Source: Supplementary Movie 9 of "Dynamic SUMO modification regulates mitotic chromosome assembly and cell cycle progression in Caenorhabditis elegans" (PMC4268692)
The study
The authors film the first mitotic division of live C. elegans embryos, depleting chosen proteins by feeding RNAi, to study the small protein modifier SUMO and its enzymes during cell division.

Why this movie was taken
It belongs to a set of three in which a candidate chromosome-associated protein is depleted; here it is topoisomerase II, top-2(RNAi). Two panels show the same embryo: left mCherry, right GFP. The caption names the strain as mCherry-H2B/GFP-AIR-2, but the main text and matching figure use mCherry-SUMO (left) with GFP-H2B, a histone marking chromatin (right), and the frames fit this better; the strain is therefore not fully certain. The area below the grey bar is blank in the frames seen. Widefield or confocal is not stated for this movie. One image every 10 s, 33 frames; the printed clock (min, s) runs from 13' 00" to 18' 20", its zero point not stated. No scale bar.

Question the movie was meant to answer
Where is the left-panel signal relative to chromatin over time, and how does its intensity behave, when TOP-2 is depleted?

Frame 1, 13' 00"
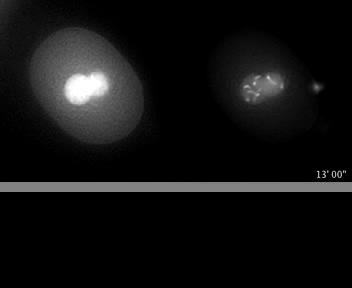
This is a one-cell C. elegans embryo in late prophase, its egg and sperm pronuclei pressed together near the cell centre with their contents still separate from the cytoplasm. H2B marks short, bright chromatin threads in each pronucleus over a haze of probably unincorporated histone, so the chromosomes have already condensed substantially despite top-2(RNAi); depletion may be incomplete. The H2B-positive spot at the cell edge is probably a polar body.

The left-panel protein fills both pronuclei and is much dimmer in the cytoplasm. That fits SUMO, a small modifier that enzymes attach to and remove from target proteins and that concentrates in nuclei; H2B should instead trace the threads. The nuclear signal is clipped, so any enrichment on chromosomes is hidden, and free SUMO cannot be told from conjugated SUMO.

Normally, the envelopes break down, spindle microtubules align the chromosomes, and sister chromatids separate. Topoisomerase II passes one DNA duplex through another to remove the tangles between sisters, and in yeast and vertebrates it is itself a major mitotic SUMO target. The experiment asks whether SUMO still gathers on chromatin without TOP-2: losing it would suggest that TOP-2 is a main substrate or is needed to recruit SUMO, while keeping it would point to other targets.

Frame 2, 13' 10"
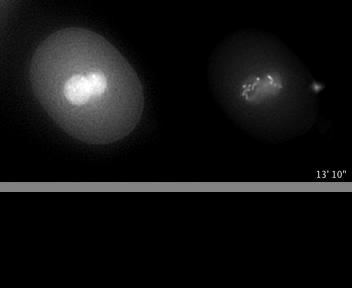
The pronuclear envelopes are probably becoming permeable, the first step of nuclear envelope breakdown. Within 10 s the SUMO-type signal inside both pronuclei falls from clipped to just readable, and the free H2B haze dims and loses its sharp edge while the threads stay bright. Bleaching should have dimmed the threads too, so leakage of soluble protein through disassembling pores fits better, although a focus shift could contribute. The pronuclei still keep their paired outline, so mixing with the cytoplasm has only begun.

The chromosomes have shifted toward the same side of both pronuclei, leaving mostly haze on the other side. Spindle microtubules entering through the weakened envelope could be pushing or capturing them, but no microtubules are labelled here.

With clipping reduced, small SUMO-type spots emerge, and the brightest lies close to an H2B thread. This is a first hint that SUMO can sit on chromatin despite top-2(RNAi), but the strong nuclear background makes it tentative.

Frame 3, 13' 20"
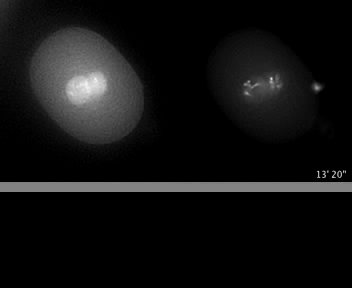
The pronuclei keep losing their soluble contents, which supports envelope permeabilisation. The SUMO-type signal inside both falls again and is no longer clipped, while the surrounding cytoplasm brightens slightly, as expected if protein is leaking out rather than bleaching. The free H2B haze has fallen to about half of its first level but is still visible, and the paired pronuclear outline persists in the SUMO-type channel. Soluble protein is therefore still draining, membrane remnants probably slow mixing, and some SUMO may be held on nuclear proteins.

The chromosomes are regrouping into one cluster per pronucleus, with maternal and paternal sets still apart. Spindle microtubules could be gathering them, though a shift in focus would also change which threads are seen.

As the background drops, the brightest SUMO-type spot stays close to a bright H2B cluster in the smaller pronucleus, which modestly strengthens the case for SUMO on chromatin despite top-2(RNAi). A brighter band where the pronuclei meet has little matching H2B, so it may simply be their overlap in depth. Most of the SUMO-type signal is still diffuse.

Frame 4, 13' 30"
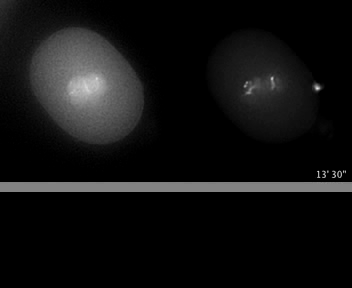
The pronuclei have now lost most of their effective barrier: the SUMO-type signal inside falls sharply again, its edge blurs into the cytoplasm, and the cytoplasm brightens a little more. The paired outline is fading, as expected when soluble protein escapes.

The chromosomes are compacting within each set. One set has narrowed into a short bar and the other into a tight curved cluster, still clearly apart. Spindle microtubules are probably capturing and gathering them, though a rotation of the set or a focus change could contribute.

As free protein leaves, bound protein shows better. The brightest SUMO-type spot sits at one end of the H2B bar, and dimmer spots coincide with the other cluster, strengthening the case for local chromatin association despite top-2(RNAi). Most of both chromosome sets shows no matching enrichment.

The band between the pronuclei is now a thin line without matching chromatin, so depth overlap, suggested earlier, looks less likely. Protein on persisting envelope between them is one possibility.

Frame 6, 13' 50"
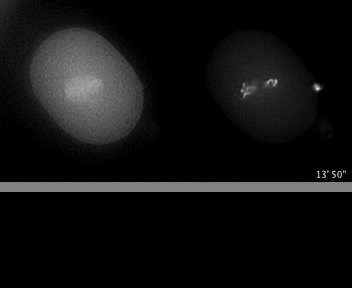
The embryo has entered early prometaphase: the two chromosome sets are lining up across the cell. In the smaller set, the H2B bar has been rearranged into a tilted arch pointing toward its partner, and the gap between the sets narrows. Together they now form a broken band roughly perpendicular to the embryo's long axis, where a metaphase plate would form if the spindle lies along that axis. Microtubules are probably driving this congression, so the chromosomes remain movable despite top-2(RNAi).

The SUMO-type signal over the old pronuclei falls further but stays above the cytoplasm in a bounded area. Envelope remnants, known to persist in this embryo, or protein bound in the forming spindle could retain it.

The thin line between the pronuclei fragments and then disappears, consistent with loss of envelope-associated material. The bright spot also fades, so it was transient or left focus. A faint SUMO-type streak now overlaps the H2B arch, extending the evidence for chromatin association beyond that spot, but the match to the other set remains weak.

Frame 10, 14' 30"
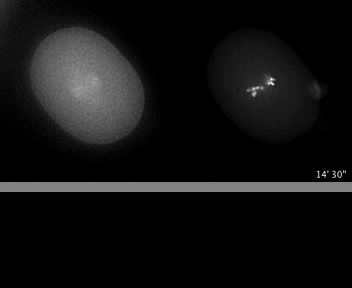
The embryo is advancing through prometaphase, drawing the maternal and paternal chromosomes toward a common plate. The outer end of the larger H2B-marked set moves inward, threads extend into the gap by 14' 10", and the sets end close together but not merged, still across the long axis. Spindle microtubules are probably pulling and pushing them there. Extended threads give way to compact, bead-like bodies, which could reflect further condensation or chromosomes turning end-on; focus also shifted in the last 10 s, as the polar body blurred abruptly, so this is not secure evidence of compaction.

The SUMO-type signal retained around the chromosomes keeps falling until its bounded area has almost dissolved into the cytoplasm, consistent with loss of the remaining barrier or release from the spindle region. Two faint patches now stand out, and each matches an H2B set. This strengthens the weak match noted earlier for the larger set: some SUMO appears to remain on or near both sets despite top-2(RNAi), though without a control embryo its amount cannot be judged.

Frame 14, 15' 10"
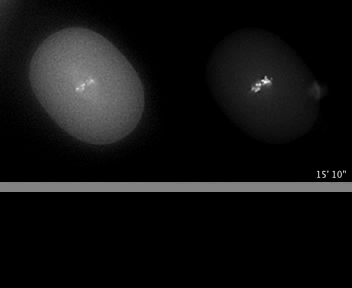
The embryo is joining its two parental chromosome sets into one plate. The gap between the H2B-marked sets closes to an almost continuous chain by 14' 50", which then shortens and thickens. It lies across the long axis but remains lumpy, with chromosome ends sticking out, so this is late prometaphase rather than a tight metaphase plate. Spindle microtubules are probably still aligning chromosomes, and top-2(RNAi) has not blocked congression here.

The SUMO-type signal now gathers on this chromatin. Two faint patches become a chain of distinct spots, rising stepwise from 14' 50" while the cytoplasm stays nearly steady. Loss of background alone would not brighten the spots, so recruitment or new conjugation is likely, although chromosome crowding and small focus changes could add to the rise. The spots follow the H2B chain, but not in proportion to its brightness, which hints at enrichment on particular chromosomal proteins or regions. This is the clearest evidence yet that SUMO can reach chromosomes after top-2(RNAi), so other substrates are plausible, unless residual TOP-2 suffices.

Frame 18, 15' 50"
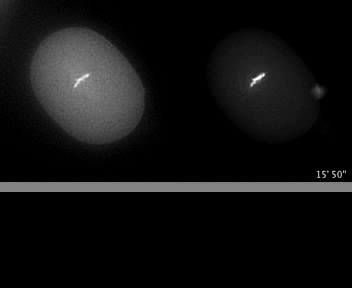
The embryo completes congression and reaches metaphase, or very nearly so, and begins moving its plate off centre. The lumpy H2B-marked chain tightens into a narrow bar across the long axis, and its projecting ends draw in. A small H2B body lying off one end until 15' 30" is gone by 15' 40"; it probably joined the plate, though it could have left focus. Meanwhile the plate shifts by about 5% of the embryo's length toward the end away from the polar body, probably the posterior, while the embryo itself stays still. Stronger posterior cortical pulling on spindle microtubules is known to displace the spindle this way in the C. elegans zygote [PMC5053539], so it probably acts here despite top-2(RNAi). Aligning and moving chromosomes does not require sisters to be untangled; separation is the stricter test.

The SUMO-type signal merges from separate spots into an almost continuous, slightly curved line along the plate. Its peak above the cytoplasm rises by about half, in steps at 15' 30" and 15' 50", while the H2B peak rises by about a tenth. Total SUMO rises less than its peak, so gathering into a tighter plate explains part of the gain, with recruitment or conjugation probably continuing. SUMO now marks most of the plate's length, strengthening the case for substrates other than TOP-2, with residual TOP-2 still possible.

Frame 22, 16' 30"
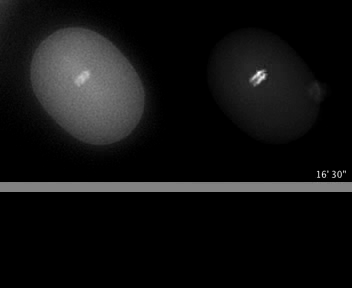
The embryo enters anaphase. Its H2B plate stays a single bar through 16' 10", opens lengthwise into two strands by 16' 20", and is wider at 16' 30" with bright material still spanning the gap. Separase has probably cut the cohesin holding sisters together, letting the spindle pull them apart toward the two ends of the cell. The spanning chromatin could be tangled DNA that depleted TOP-2 left unresolved, but early anaphase arms can also overlap, so later separation must decide.

The SUMO-type signal reaches its maximum on the plate at 16' 00" to 16' 10", then changes from a sharp line to a broad patch over the chromosomes and the gap. Its peak falls by about a third by 16' 30", but the total over the chromosomes falls only by about a fifth, so much of the dimming is spreading. A modest true loss is likely, through SUMO proteases or departure of modified proteins. The patch is as bright in the gap as on the strands, where H2B already dips. In an untreated embryo of the same study, the SUMO line instead splits with the sisters into two lines as soon as they open. SUMO here therefore fails to part cleanly with the chromosomes, probably because linked chromatin or its associated proteins stay between them. The two-stranded pattern in the other channel favours H2B over AIR-2, which normally moves between the separating sisters.

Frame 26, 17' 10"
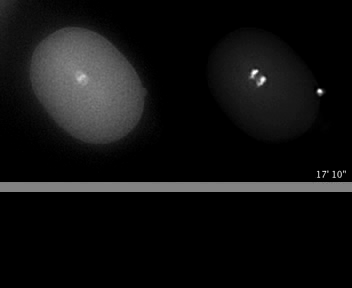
The embryo continues anaphase, but its sister chromosome sets part slowly and remain linked. The two H2B-marked strands shorten into compact clusters only about 8% of the embryo's length apart at 17' 10", 50 s after opening; in an untreated embryo of the same study they were about 15% apart after the same time. Bright material spans the gap at 16' 40" and fades stepwise, yet at 17' 10" the gap still holds more H2B than the almost empty gap between untreated sisters at a similar distance. Unresolved DNA tangles are therefore probably resisting the spindle. The chromosome pair also swings sideways by 3% to 4% of the embryo's length between frames, having barely done so before anaphase. Cortical pulling is known to rock the anaphase spindle in this embryo [PMC5053539], so that pulling probably persists while the sisters stay tethered.

Most SUMO-type signal stays between the chromosomes instead of travelling with them. It narrows to a patch centred in the gap, which brightens again from 16' 40" as the total over the region declines, and by 17' 10" two dimmer lobes lie over the sets. The untreated embryo shows the opposite: weak SUMO on both sets and little between them. SUMO here probably sits on linking chromatin or on midzone proteins such as AIR-2, which normally occupies this region.

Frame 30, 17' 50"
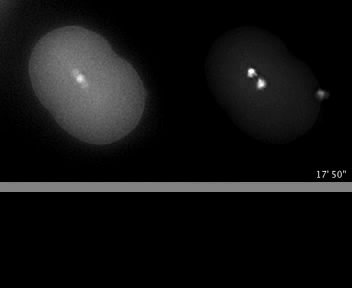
The embryo begins cytokinesis while its sister chromosomes are still close together and apparently linked. A furrow becomes evident from 17' 30" to 17' 40", first as slight flattening on both sides and then deepening faster on the polar-body side. RhoA-driven actomyosin is probably constricting the cortex, and one-sided ingression is common in this embryo. The furrow points at the gap between the sets, which lies off centre, and leaves the polar-body half slightly larger, as expected if that half becomes the larger anterior cell.

The H2B-marked sets round up and part only to about 12% of the embryo's length, with thin strands between them from 17' 30", the remains of the broader link seen earlier. Focus shifts make the strands vary from frame to frame. They fit a chromatin bridge left by insufficient TOP-2, as other work finds such bridges in C. elegans embryos after top-2(RNAi) [PMC5820297].

The SUMO-type signal keeps concentrating into a bright spot in that gap, until its peak rivals that of the metaphase plate. The spot probably marks midzone or bridge-associated conjugates. The lobes over both sets stay dim and hardly change, so they are more simply explained as SUMO remaining on the chromosomes than as SUMO returning to new nuclei.

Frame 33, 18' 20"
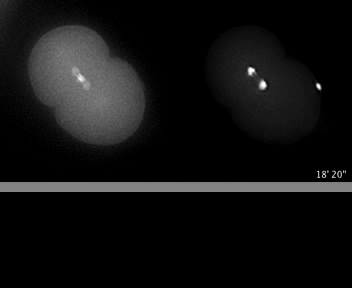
The embryo drives cytokinesis onward while its sister chromosomes remain tethered. The furrow deepens on the polar-body side, and the opposite side, only flattened before, now forms a clear notch, so the contractile ring is closing from both sides toward the gap between the sets. The H2B-marked sets part only a little, to about one seventh of the embryo's length, compared with about one fifth in an untreated embryo of the same study 120 s after sister opening. Thin strands still span them. Their persistence fits a chromatin bridge from unresolved DNA, which the furrow may cut or fail to pass; the movie ends too early to tell.

The SUMO-type spot stretches into a short rod between the sets, and the lobes over them become rounder but barely brighter. In the untreated embryo, SUMO on the sets has already begun a steep rise by this time, so its return to reforming nuclei is not yet evident here. The rod outshines the lobes although H2B there is much weaker, so it follows midzone or bridge-associated proteins rather than DNA amount.

Overall, SUMO built up on metaphase chromosomes, fell only partly at anaphase and concentrated between the sisters despite top-2(RNAi). TOP-2 is therefore unlikely to be its only target, though residual TOP-2 remains possible and amounts need quantified controls.

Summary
In a C. elegans zygote, the pronuclear envelopes must open before spindle microtubules align the chromosomes and separate the sisters. Topoisomerase II normally untangles sister DNA, and enzymes add and remove SUMO on chromosomal proteins. Here, the H2B-marked chromosomes were already condensed at 13' 00" despite top-2(RNAi). The pronuclei lost soluble protein from 13' 10", and the parental chromosome sets met around 14' 50" and formed a plate by about 15' 50", while the plate moved off centre, probably toward the posterior. The SUMO-type signal gathered on that chromatin, clearly from 14' 50", and peaked at 16' 00" to 16' 10". Sisters began parting at 16' 20", and the signal spread and partly fell, then concentrated between them from 16' 40". Furrowing was evident from 17' 30" to 17' 40" and had notched both sides by 18' 20". The sisters were then only about one seventh of the embryo's length apart, against one fifth in an untreated embryo of the same study, and still joined by thin H2B strands, probably DNA left tangled by TOP-2 loss. The movie ends before cytokinesis completes.

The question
The movie answers this largely for location and timing, if the left panel is SUMO and the right H2B; the study's untreated movies support this, because SUMO fills the pronuclei in the same way and AIR-2, unlike the right-panel signal, moves between the sisters. The left signal is nuclear and clipped at 13' 00", disperses by 14' 30", lies on chromatin as spots at 15' 10" and as a line at 15' 50", and becomes a patch at 16' 30". By then its peak is about a third lower but its total only about a fifth. It forms a spot, then a rod, between the sisters at 17' 50" to 18' 20", with dim lobes over both sets. TOP-2 is therefore probably not the only substrate. The movie cannot show whether the amount is normal or how far TOP-2 was depleted: it is one embryo, display settings may differ from those of the untreated movie, and focus changed.

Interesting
First, cytokinesis proceeds while chromatin still spans the division plane (17' 30" to 18' 20"). Measured from sister opening, the furrow is no later than in one untreated embryo, so bridged DNA probably does not delay ingression; a delay in final cutting could not be seen. Longer movies with more controls and a membrane marker would show whether the bridge is cut.

Second, the SUMO-type rod outshines the lobes where H2B is weak (18' 20"). The untreated H2B embryo shows almost no SUMO in this gap, while an untreated embryo carrying GFP-AIR-2 shows a thin SUMO band there. A normal midzone pool may therefore be enlarged or held longer by the bridge; modified AIR-2 or bridge proteins are candidates. I am confident of the mismatch, not of its cause. Imaging SUMO with AIR-2 after top-2(RNAi), severing the bridge by laser, or using conjugation-defective SUMO could separate these.

Third, SUMO-type protein stays above cytoplasmic level in a bounded region after the pronuclei leak, with a thin line between them lacking matching chromatin (13' 30"). Envelope remnants may retain it. This is tentative; an envelope marker and photobleaching could test it.

